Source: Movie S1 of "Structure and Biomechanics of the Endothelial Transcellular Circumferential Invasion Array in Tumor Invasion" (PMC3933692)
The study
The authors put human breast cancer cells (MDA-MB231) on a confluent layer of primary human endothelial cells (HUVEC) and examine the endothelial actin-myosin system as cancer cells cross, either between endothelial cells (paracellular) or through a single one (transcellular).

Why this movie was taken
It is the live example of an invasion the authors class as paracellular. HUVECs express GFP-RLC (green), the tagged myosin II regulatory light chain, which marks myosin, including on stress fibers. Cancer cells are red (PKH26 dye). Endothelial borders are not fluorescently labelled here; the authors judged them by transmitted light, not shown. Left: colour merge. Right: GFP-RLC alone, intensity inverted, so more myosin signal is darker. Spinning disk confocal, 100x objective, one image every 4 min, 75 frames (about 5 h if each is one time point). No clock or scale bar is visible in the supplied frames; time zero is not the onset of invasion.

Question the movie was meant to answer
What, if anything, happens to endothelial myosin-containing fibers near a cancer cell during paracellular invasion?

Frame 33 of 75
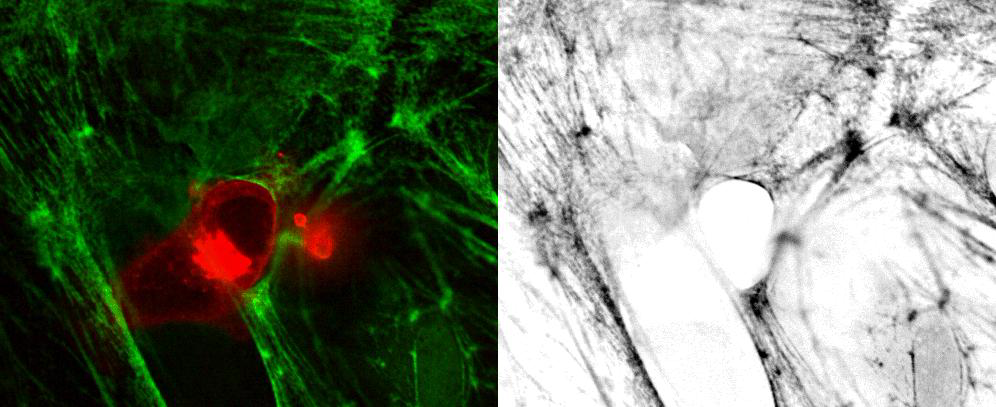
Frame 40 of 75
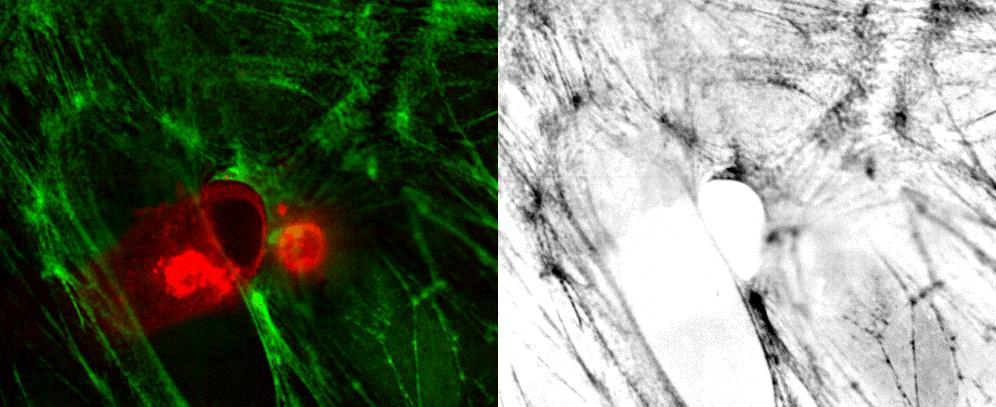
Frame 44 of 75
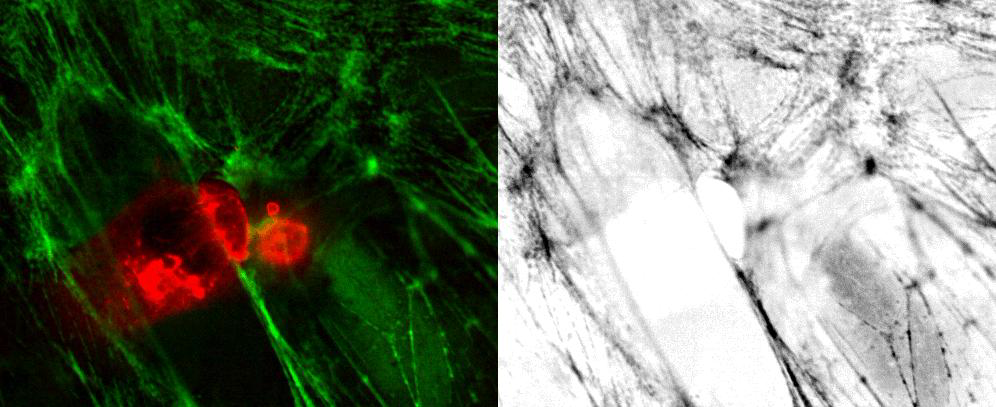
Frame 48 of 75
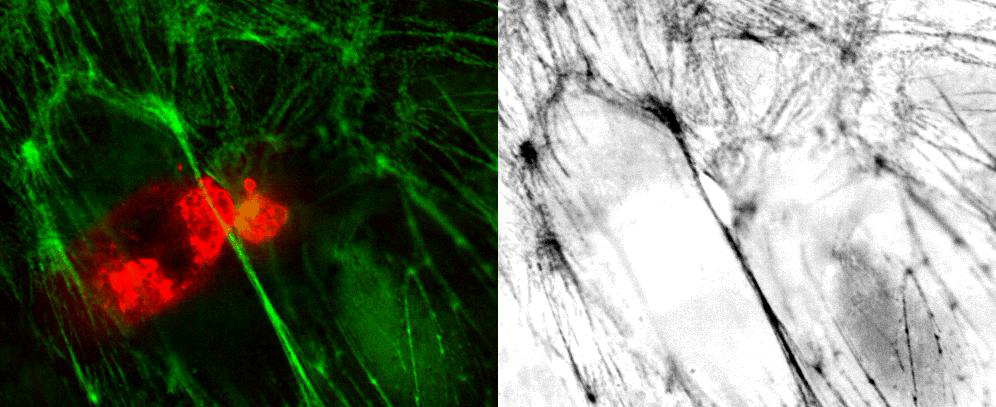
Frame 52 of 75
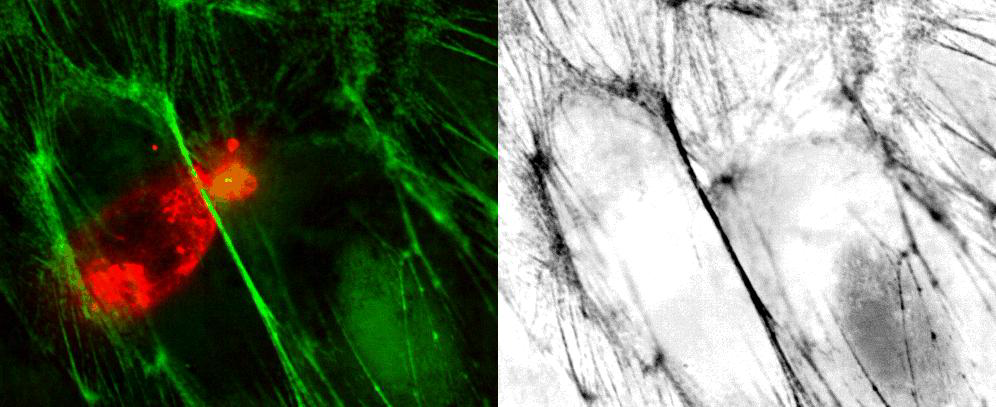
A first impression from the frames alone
The margin strand's myosin signal nearly vanishes during nuclear passage, then returns on the same line. Seen: the strand is thin but present at frames 40-41, only traces at frame 43, back at frame 44, and a thick cable by frames 47-48. The dye-poor area, probably the nucleus, crosses in the same frames. The bundle continuous with the strand below the opening stays crisp at frame 43, so whole-field defocus is a poor explanation. Inference: this could be local myosin unloading, stretch-thinning, lift out of plane, or rupture with fast rebuilding. A reversible gap in one margin, timed to the nucleus, would be a specific barrier response and not general fiber loss.

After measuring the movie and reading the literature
Myosin strand fades, then returns, as cell passes
In one crossing, a myosin strand at the edge of an endothelial opening dims by about 40-50% for two images while the cancer cell's probable nucleus straddles it, then brightens; it never disappears, and the authors already described this fibre as pushed to another focal plane and returning.

The tests that would decide the cause (z-stack, actin and nuclear labels, repeated crossings) cannot be run on these files. What follows is one strand in one crossing.

When a cancer cell squeezes between endothelial cells it must push aside contractile bundles at their margins. Here one margin strand crosses the invading cell. The first reader saw its myosin nearly vanish as the probable nucleus passed, then return.

The fading is real. In the inverted panel the strand's mean peak falls from 18 at frames 39-40 to about 4 at frames 42 and 43, then rises to 21 at frame 44 and 190 at frame 48. It is local: the median patch did not dim at that step, and the strand's ratio of 0.24 is in the extreme tail. Seven other low-ratio sites showed, by eye, no discrete strand that faded and returned. One caution is that the bundle below also lost integrated signal, though without rebound.

The near-disappearance owes much to display. The inverted panel sets low values to zero. In the colour panel the strand stays visible on its line at frames 42-43, about 40-50% lower in height and 20-30% lower in integral than at frame 41. A collinear remnant makes rupture unlikely; the transcellular movie shows a break, with no return.

The timing also holds in this single event: dye-poor area lies on both sides of the strand at frames 41-43 and has left the far side by frame 44. That it is the nucleus is inference.

Width gives a mixed answer on cause. At frame 43 the strand is broader than at frames 41 and 44, as lift out of focus predicts; at frame 42 it is already dim with little broadening, which leaves room for stretch-thinning. Fluorescence-recovery half-times of about 100 s on stress fibres mean myosin exchange within one 4-min interval is also possible.

The authors already describe this strand. They write that it was displaced to a different focal plane, stayed linear and returned as the cell crawled past, and Fig. 1E marks it faint and then thick. They do not discuss the nucleus or plot the dip in any figure I opened, Figs 1-6 and S1. Their long myosin gaps are marked only for transcellular arrays.

I conclude that this is a partly exaggerated view of an event that the source paper reports and explains. What remains is an apparent synchrony with the nucleus, seen once, with lift favoured and stretch not excluded.

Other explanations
1. Stretch-thinning/myosin dilution without lift, about 20%. For: dimming with little broadening at f42; stretched myosin-denuded strand in Fig 1H and Movie S2. Against: the line moves only about 3.5 px at row 225 from f41 to f44, and f43 is broader. Lengthening out of plane is unmeasured.
2. Local biochemical myosin unloading, about 7%. For: myosin is the only endothelial label; Fig 2C gives a stress-fibre FRAP half-time of about 100 s, so exchange within one 4-min interval is possible. Against: nothing here measures phosphorylation or actin.
3. Rupture and rebuilding by a neighbour, about 4%. For: ablated fibres can be replaced in minutes, sometimes within one interval (Movie S3, Fig 5A). Against: collinear remnant at f42-43 and no recoil, unlike S2 and S5.
4. Display or whole-field artefact as the whole cause, about 4%. For: clipping exaggerates depth; the lower bundle's integral also falls around f40-43. Against: the left panel keeps the dip and rebound, and other patches do not dip at that step.

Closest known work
Nearest: PMC3933692 (source, opened): same strand, same fade and return, explained as focal displacement. Left as new: only the measured depth and its coincidence with the probable nucleus, in 1 event.
PMC3749209 (opened in passages): reversible thinning, lengthening and repair of stress fibres over 2-5 um in fibroblasts; measured with actin, no invading cell.
PMC4737874 (opened in passages): endothelial actomyosin structures confine pores during leukocyte diapedesis; recruitment, not a dip.
PMC3777879 (abstract opening only): T-cell myosin IIA helps squeeze the nucleus through endothelium; the migrating cell's own myosin.
PMC9376816 (abstract opening only): nuclei indent around slender artificial obstacles; similar geometry only.

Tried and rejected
Whole-field defocus, bleaching or intensity step at f42-43: not seen. Spliced or repeated frames there: none indicated, frame-to-frame change 13-16 grey levels. Red bleed as the whole remnant: rejected by the peak offset at f43. Right-panel width: unusable because of zero clipping. My earlier reading that the strand shows no clear broadening was wrong for f43: the bootstrap fit finds broadening at f43 but little at f42. Dips elsewhere: 7 other low-ratio sites inspected, none by eye a discrete strand fading and returning; this is a visual check of the lowest windows, not a test of every strand over or away from a nucleus. Literature searches on nuclear passage, endothelial fibres and strain gave nothing closer than the source.

